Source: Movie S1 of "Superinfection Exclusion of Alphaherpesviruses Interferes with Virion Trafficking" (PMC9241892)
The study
Superinfection exclusion is when a virus already infecting a cell limits a second infection of that cell. The authors study it for pseudorabies virus (PRV) and herpes simplex virus 1, using fluorescent viruses and live microscopy.

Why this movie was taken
It follows virus particles on living pig kidney epithelial cells (PK15). The file caption names no condition; from the file order and text it should be direct infection, meaning previously uninfected cells given PRV 137 at a multiplicity of infection of 100, as the comparison for cells already infected with non-fluorescent PRV. PRV 137 carries GFP on the envelope protein gM (green) and mRFP on the capsid protein VP26 (red); overlap looks yellow to orange and marks particles carrying both labels. Single panel, brightfield merged with both colours. Imaging began right after virus was added, one frame every 2.5 min; the printed clock runs from 0.092 to 1.093 h. Scale bar 10 µm.

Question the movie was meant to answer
Where are the green and red signals in and around the cells over time, and do they stay together?

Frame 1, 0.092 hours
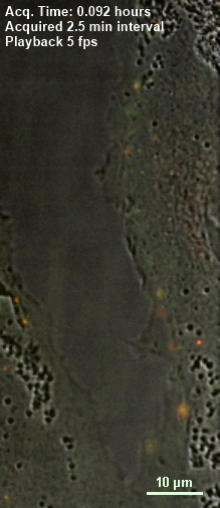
PK15 epithelial cells, thinly spread on either side of a cell-free gap, are meeting PRV particles that each carry a VP26-mRFP capsid inside an envelope bearing gM-GFP. In PRV generally, gC tethers virions to heparan sulfate, gD engages receptors such as nectin-1, and gB with gH/gL fuses envelope to cell membrane. Fusion leaves gM in that membrane and frees the capsid, which dynein carries along microtubules toward the nucleus. Separation of the two labels would therefore fit entry, whereas an intact virion, bound or endocytosed, should keep both.

At about 5.5 minutes, virions have already reached the cells: dual-labelled spots lie along the thin margins bordering the gap, probably still enveloped. A few spots over the right-hand cell are mostly VP26, which could be capsids already past fusion or particles with little gM-GFP; one frame cannot decide. Broad, hazy spots near the lower margin are probably virions or clumps above the focal plane. Weak gM-channel patches along the right cell's edge could be capsid-free particles, deposited envelope or autofluorescence. The grainy VP26-channel signal deeper in that cell is probably autofluorescence, since new capsid protein takes hours to make. The dark round bodies are probably lipid droplets or vesicles.

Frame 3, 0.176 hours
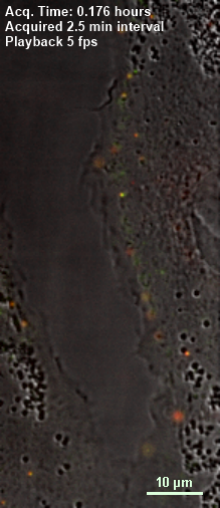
One large virion or clump at the lower margin of the right-hand cell may be fusing: it loses about a third of its gM-GFP within the first 2.5 minutes and about half by 10.6 minutes, while its VP26 holds and it shifts only about 1 µm. Fusion would let gM spread into the plasma membrane and leave capsid signal behind. The equally blurred neighbour keeps both labels, so dimming of the whole gM channel is an unlikely explanation. A focus shift, a changing clump, or an acid endosome, which dims GFP but spares RFP (PMC11864615), could mimic separation. At 8 minutes a VP26 particle without visible gM is over the cell-free gap, so labels can be unequal before entry.

More particles now dot this cell's upper margin, including a bright dual-labelled one, so binding probably continues. Most spots remain peripheral, and the deeper VP26-rich spot moves roughly with nearby droplets, giving no clear sign of dynein-driven transport. The thin edge, probably an actin-driven lamellipodium, reshapes and pushes into the gap, perhaps helping catch virus. Its weak gM patches look more punctate, but the gM background has dropped to the display floor, so autofluorescence is not excluded.

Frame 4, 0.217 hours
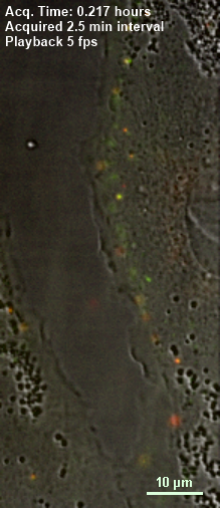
Most particles are still at the bound or early-entry stage, with little movement inward. The bright dual-labelled virion at the right-hand cell's margin keeps both gM and VP26, so it is probably intact. About 2 µm away, a small, dim VP26 punctum without visible gM merely keeps pace with the advancing margin; it could be a freed capsid not yet moving inward, or a gM-poor particle. The deeper VP26-rich spot shifts toward the gap together with nearby droplets, suggesting cytoplasm carries it as the cell spreads, rather than dynein. The lower gap narrows as thin sheets from both cells push in, and the right-hand sheet raises a ruffle.

The large VP26-dominated clump remains rounded, hazy and almost fixed. I now hold my fusion reading less firmly: a freed capsid should be a small spot within the cell layer. Another VP26 spot without obvious gM, fainter than the last, lies over the cell-free gap, again suggesting label imbalance can occur without entry.

Near the margin, a gM punctum without visible VP26 stands out, perhaps a capsid-free particle. The whole gM background recovers from the display floor, so stronger marginal patches are not evidence of accumulation.

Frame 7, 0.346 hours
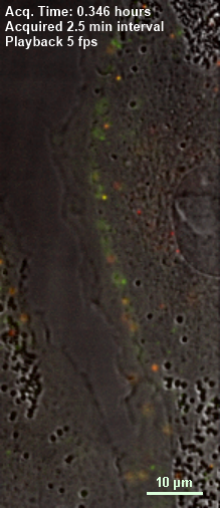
Capsids have probably entered the right-hand cell and reached its nucleus. Sharp VP26 puncta without visible gM appear in the interior from about 15.5 minutes, when the visible near rim of the nucleus is still bare; two sit on that rim by 18 minutes. Both are still there at 20.8 minutes, keeping pace with the nucleus as the cell shifts toward the gap, which fits docking at nuclear pores, as incoming HSV capsids do (PMC10718459). Dynein could cover the distance from the margin within one 2.5-minute interval, so the transport itself goes unseen.

The gM puncta stay in the peripheral band, as expected if envelopes remain at the entry site, though capsid-free particles could look the same. The bright dual-labelled virion there is still intact. The band has itself moved about 3 µm toward the gap since 13 minutes as the cell spreads, and the lamellipodium reaches several micrometres beyond it.

The large VP26-dominated clump disappeared within one frame, leaving a dim dual-labelled spot nearby. I therefore withdraw my fusion reading: it probably drifted away.

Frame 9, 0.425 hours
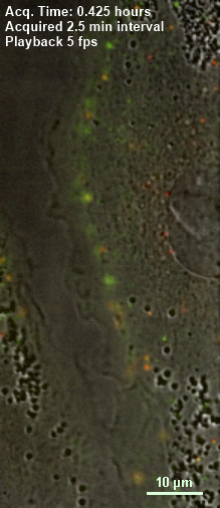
Capsid delivery to the right-hand cell's nucleus appears to continue. The two VP26 puncta at the nuclear edge hold their places for another 4.7 minutes, which supports docking over chance passage. An interior punctum without visible gM first moves about 2 µm nearer the nucleus. By 25.5 minutes it is gone from that spot and a third punctum sits at the rim, probably the same capsid carried by dynein, though the gap between frames hides its path.

The gM-rich band advances another 2 to 3 µm toward the gap, outpacing the nucleus, while droplets in the opposite cell barely move. The gM is therefore associated with the spreading cell rather than fixed to the dish. The bright dual-labelled virion travels with it, still unseparated after 25 minutes, so entry is not synchronous. The gM background rises even over the gap, so brighter gM spots do not show accumulation.

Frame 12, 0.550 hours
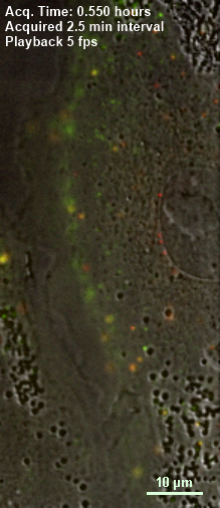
Capsids are still collecting at the right-hand cell's nucleus. A fourth VP26 punctum without visible gM joins the rim by 30.5 minutes, close beside an earlier arrival, and is still there at 33 minutes. All four keep pace as the nucleus shifts about 1.5 µm toward the gap, strengthening the case for docking. A VP26 punctum seen about 3 µm from the rim at 28 minutes may be the newcomer, though its path is unseen.

Behind the gM-rich band, small gM puncta more than double, from about 7 to 17, faster than VP26 spots. Capsid-free light particles, which alphaherpesviruses make in abundance (PMC4959669), or internalised envelope could supply them. The band advances roughly twice as far as the nucleus, with no visible gM at the rim. The bright dual-labelled particle in it becomes dimmer and less compact at 33 minutes, with gM slightly offset; this could be early separation, but defocus or neighbouring particles could look the same.

Fresh dual-labelled spots among the droplets are probably newly bound or endocytosed virions. The right-hand lamellipodium keeps spreading, nearly closing the gap midway.

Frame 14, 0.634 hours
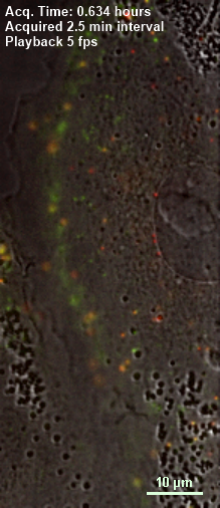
The right-hand cell's nucleus gains no clear new capsid between 33 and 38 minutes, but the four VP26 puncta at its rim all keep their places as it shifts about 1 µm, so stable docking remains the best reading. A VP26-rich punctum appears in the cytoplasm by 35.5 minutes, roughly 10 µm from the rim, then only drifts with the cell.

Among the droplets, one dual-labelled particle may be fusing: its gM and VP26 look offset at 35.5 minutes, and by 38 minutes hazy gM remains there without visible VP26. Defocus, or movement between exposures of the two labels, could mimic this.

The suspected separation in the marginal band now looks more like neighbours, since the dual-labelled part keeps both labels beside a gM patch. Small gM-only puncta become clearer several micrometres behind the band, perhaps capsid-free particles or internalised envelope. The whole gM background drops at 38 minutes, so more VP26-dominated spots do not by themselves indicate envelope loss.

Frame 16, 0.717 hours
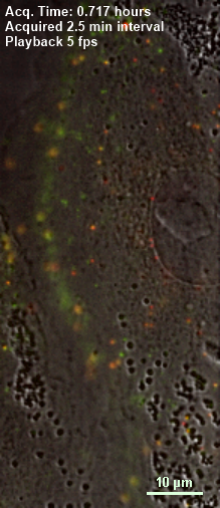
Capsids remain stably held at the right-hand cell's nucleus. All four VP26 puncta keep their places at its rim over another 5 minutes, with faint VP26 along the lower rim at 43 minutes that needs another frame before I call it arrival. Below the nucleus, a bright VP26 spot lying against a droplet gives way to several dimmer puncta about 5 to 9 µm from the rim. Most of these keep weak gM and only one clearly lacks it, so a cluster of largely unseparated particles coming apart is likelier than a set of freed capsids, although focus change or unrelated particles would look similar.

The gM band advances 1 to 2 µm, again outpacing the nucleus, and still carries dual-labelled particles, so many virions have not separated their labels by 43 minutes. The hazy gM beside the droplets persists without visible VP26, as deposited envelope would, but its origin remains unproven. A VP26-rich spot now lies among dual-labelled ones there; the rapidly rearranging droplets make motion between exposures a good alternative to separation.

The ruffle in the lower gap flattens as the opposing cell edges close in, probably through actin remodelling.

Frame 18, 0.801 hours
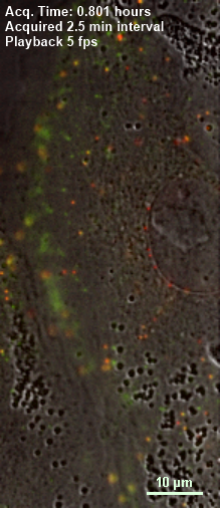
Capsid delivery to the right-hand cell's nucleus has probably resumed: besides the four established VP26 puncta, another without visible gM appears on the near side of the rim at 48 minutes, and two stand out along the lower rim. The lower pair emerges where VP26 was already faint at 43 minutes, so better focus may be revealing earlier arrivals. Fainter puncta below the nucleus now form a loose line toward the rim, which might follow a microtubule. Most in that line still carry some gM, so they are not clearly freed capsids, and no single one can be followed inward.

In the gM band, one particle may have fused. It carried both labels at 43 minutes, but only an elongated gM patch is visible there at 45.5 and 48 minutes, while a close neighbour keeps both. Departure of the virion from existing gM could look the same.

Among the droplets, the VP26-rich spot still lacks visible gM across three frames while its two neighbours remain dual-labelled, making motion between exposures less likely than I suggested.

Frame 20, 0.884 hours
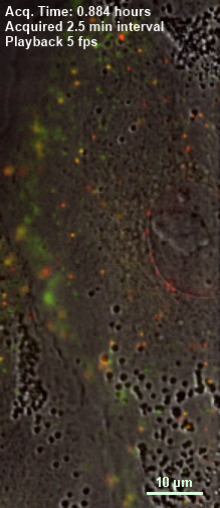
Capsids stay docked at the right-hand cell's nucleus, and at least one more has probably joined them. The VP26 puncta along the near rim persist through 53 minutes, and the lower-rim spot becomes a brighter, closely spaced pair without visible gM. Continuous faint VP26 along that rim could be unresolved capsids or light from capsids out of focus. The loose line below the nucleus has broken up; one punctum about 6 µm from the rim brightens, but the cluster farther out hardly moves, weakening my suggestion of a shared microtubule track.

The gM band advances another 1.5 to 2 µm. Its elongated gM patch contracts into a compact bright spot by 53 minutes, perhaps membrane folding or internalisation, though focus could contribute. Its dual-labelled neighbour becomes VP26-dominated, but a nearby VP26 punctum vanishes as this begins, so convergence explains it as well as fusion.

Among the droplets, the VP26-rich spot still lacks visible gM, and the hazy gM persists, favouring lasting separation or unequal labelling over motion between exposures.

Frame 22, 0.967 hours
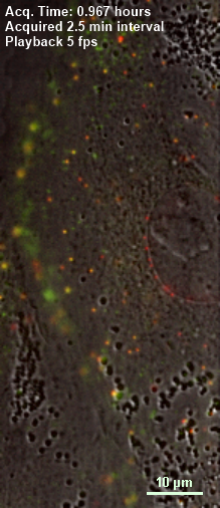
Another capsid has probably docked at the right-hand cell's nucleus. At 58 minutes a sharp VP26 punctum without visible gM sits on a stretch of the near rim that was empty at 55.5 minutes, and it is as bright as its neighbours. The established puncta on both sides keep their spacing while the nucleus slides about 1 µm along the cell, so this is an arrival rather than one of them moving. Its path is unseen. A VP26 punctum about 3 µm below the nucleus at 55.5 minutes need not be the source: at 58 minutes a similar gM-free punctum lies about 6 µm below, so that one may have moved away.

The upper gM band still advances about 1 µm, but its lower part, including the compact gM spot, stalls where the cells are closing together, probably from contact. A hazy dual-labelled particle ahead of the band moves roughly 2 µm back toward it, perhaps by retrograde actin flow.

Among the droplets, a bright dual-labelled particle now abuts the persistent gM patch, showing that proximity need not mean separation. The VP26-rich spot is no longer clearly resolved from a dual-labelled neighbour, so its separation cannot be followed further.

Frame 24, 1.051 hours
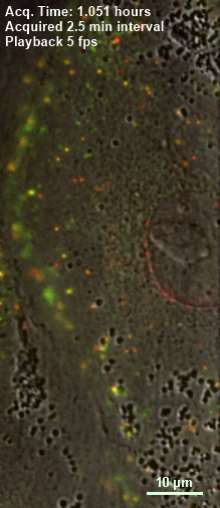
Two more capsids have probably docked at the right-hand cell's nucleus. At 60.5 minutes a VP26 punctum appears on the lower rim beside the bright pair, and a dimmer one on the near rim, both where signal was near background at 58 minutes. Both lack visible gM and remain at 63 minutes as the nucleus slips about another 1 µm along the cell. The 58-minute arrival also stays. The lower newcomer lies so close to the pair that an already docked capsid coming into focus is possible. A VP26 pair in the cytoplasm drifts toward the margin with the spreading cell, showing no inward transport.

The upper gM band advances about 1 µm while its lower part stays stalled, supporting restraint where the cells meet. A sharp gM-rich, dual-labelled particle appears just behind the band at 63 minutes, perhaps a newly bound virion, so entry probably remains asynchronous.

Among the droplets, the persistent gM patch overlies one dark round body and moves with it, making an internalised vesicle or overlap as plausible as the deposited envelope I favoured. Its neighbour remains dual-labelled. The brighter gM background is field-wide and does not indicate accumulation.

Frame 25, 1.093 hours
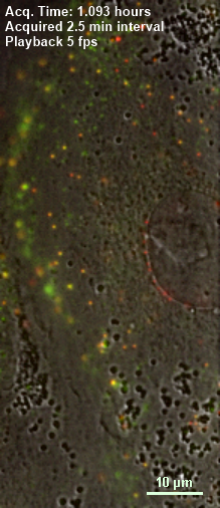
By 65.6 minutes, the right-hand cell keeps its VP26-marked capsids along the near and lower nuclear rim, still without visible gM. Their spacing is largely unchanged and the nucleus barely shifts, so docking holds. The sharper nuclear outline suggests a small focus change, so I count no new arrivals.

The sharp dual-labelled particle moves about 1 µm toward the gap with the upper gM band, so it is probably attached to this cell and still intact. The lower band gains no ground where the cells meet.

Among the droplets, the bright dual-labelled particle and the gM-bearing dark body separate from about 1 to 2 µm. Most gM stays with the dark body, so I now favour a vesicle or droplet-associated signal over envelope left by that neighbour; weak gM-channel signal on other droplets also permits autofluorescence. A lower particle turns VP26-dominated, but one frame amid moving droplets cannot show fusion.

Entry therefore remains incomplete: labels are separate at the nucleus, yet many peripheral virions keep both.

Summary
PRV virions bind PK15 cells and deliver their capsids to the nucleus. Known alphaherpesvirus biology supplies the unseen steps: envelope fusion, transport along microtubules by dynein and kinesin, and docking at nuclear pores (PMC10718459). At 5.5 minutes, dual-labelled spots lay mostly near the right-hand cell's margin. Sharp VP26 puncta without visible gM appeared inside by 15.5 minutes, while the visible near rim was still bare; two sat on it by 18. A third joined by 25.5 minutes, a fourth by 30.5, and more by 48 and 53. Another appeared at 58 and probably two more at 60.5, leaving about ten on the near and lower rim. All moved with the nucleus and stayed to 65.6 minutes. The far rim remained out of view. Meanwhile the cell spread across the gap carrying a gM-rich peripheral band. Behind this band, within a strip of fixed width that came to include the near rim, VP26 spots rose from one to four early on to about 20, and gM spots from two or three to about 40, so particles kept accumulating. Many kept both labels to the end, probably bound or endocytosed virions not yet fused. No fusion event was established, and no single capsid was followed all the way inward.

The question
The movie answers this partly. At 0.092 hours the strong VP26 spots near the margins also carry gM. By 0.346 hours VP26 without visible gM is at the nuclear rim, while gM stays mainly peripheral. The frames at 0.634, 0.884 and 1.093 hours show more VP26 puncta along that rim, still without visible gM. At 1.093 hours, 14 of 78 measurable VP26 spots lack detectable gM, and nine of those are on the rim; elsewhere most keep both labels. The labels therefore separate for capsids at the nucleus and mostly stay together outside it, alongside many gM spots without VP26. Where and when they separate is unresolved: 2.5-minute sampling, focus, gM-only particles, VP26-only spots seen over the gap, and possible GFP dimming in acid endosomes leave fusion unproven. Without the superinfected condition, the movie cannot address exclusion.

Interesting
1. The gM band advances with the spreading cell, stays behind its leading edge, and brightens about threefold above its surroundings. Cortical actin may hold envelopes or particles there, or retrograde flow may collect them; HSV surfs along filopodia in other cells (PMC10704452). Association with the cell is fairly certain; the mechanism is a guess. Imaging labelled actin with a plasma-membrane marker and gM, with and without mild actin inhibition, would test it.

2. VP26 collects on the near and lower rim, while the visible upper rim stays mostly bare apart from a spot near its far side late on. Microtubule layout or the side of entry could bias delivery. I am moderately sure of the visible asymmetry, but the far rim is out of view. Z-stacks with labelled microtubules, centrosome and nuclear pores would test it, as would nocodazole.

3. A broad, irregular structure inside the nucleus shows only one bright edge at first, a nearly closed outline by 0.634 hours, and a partly faded one at 1.093 hours. It moves with the nucleus throughout, so a large nucleolus or a nuclear-envelope fold is likely, and the fading may be focus. My confidence is low. Lamin and nucleolar labels in z-stacks, with uninfected spreading cells, would separate these possibilities.

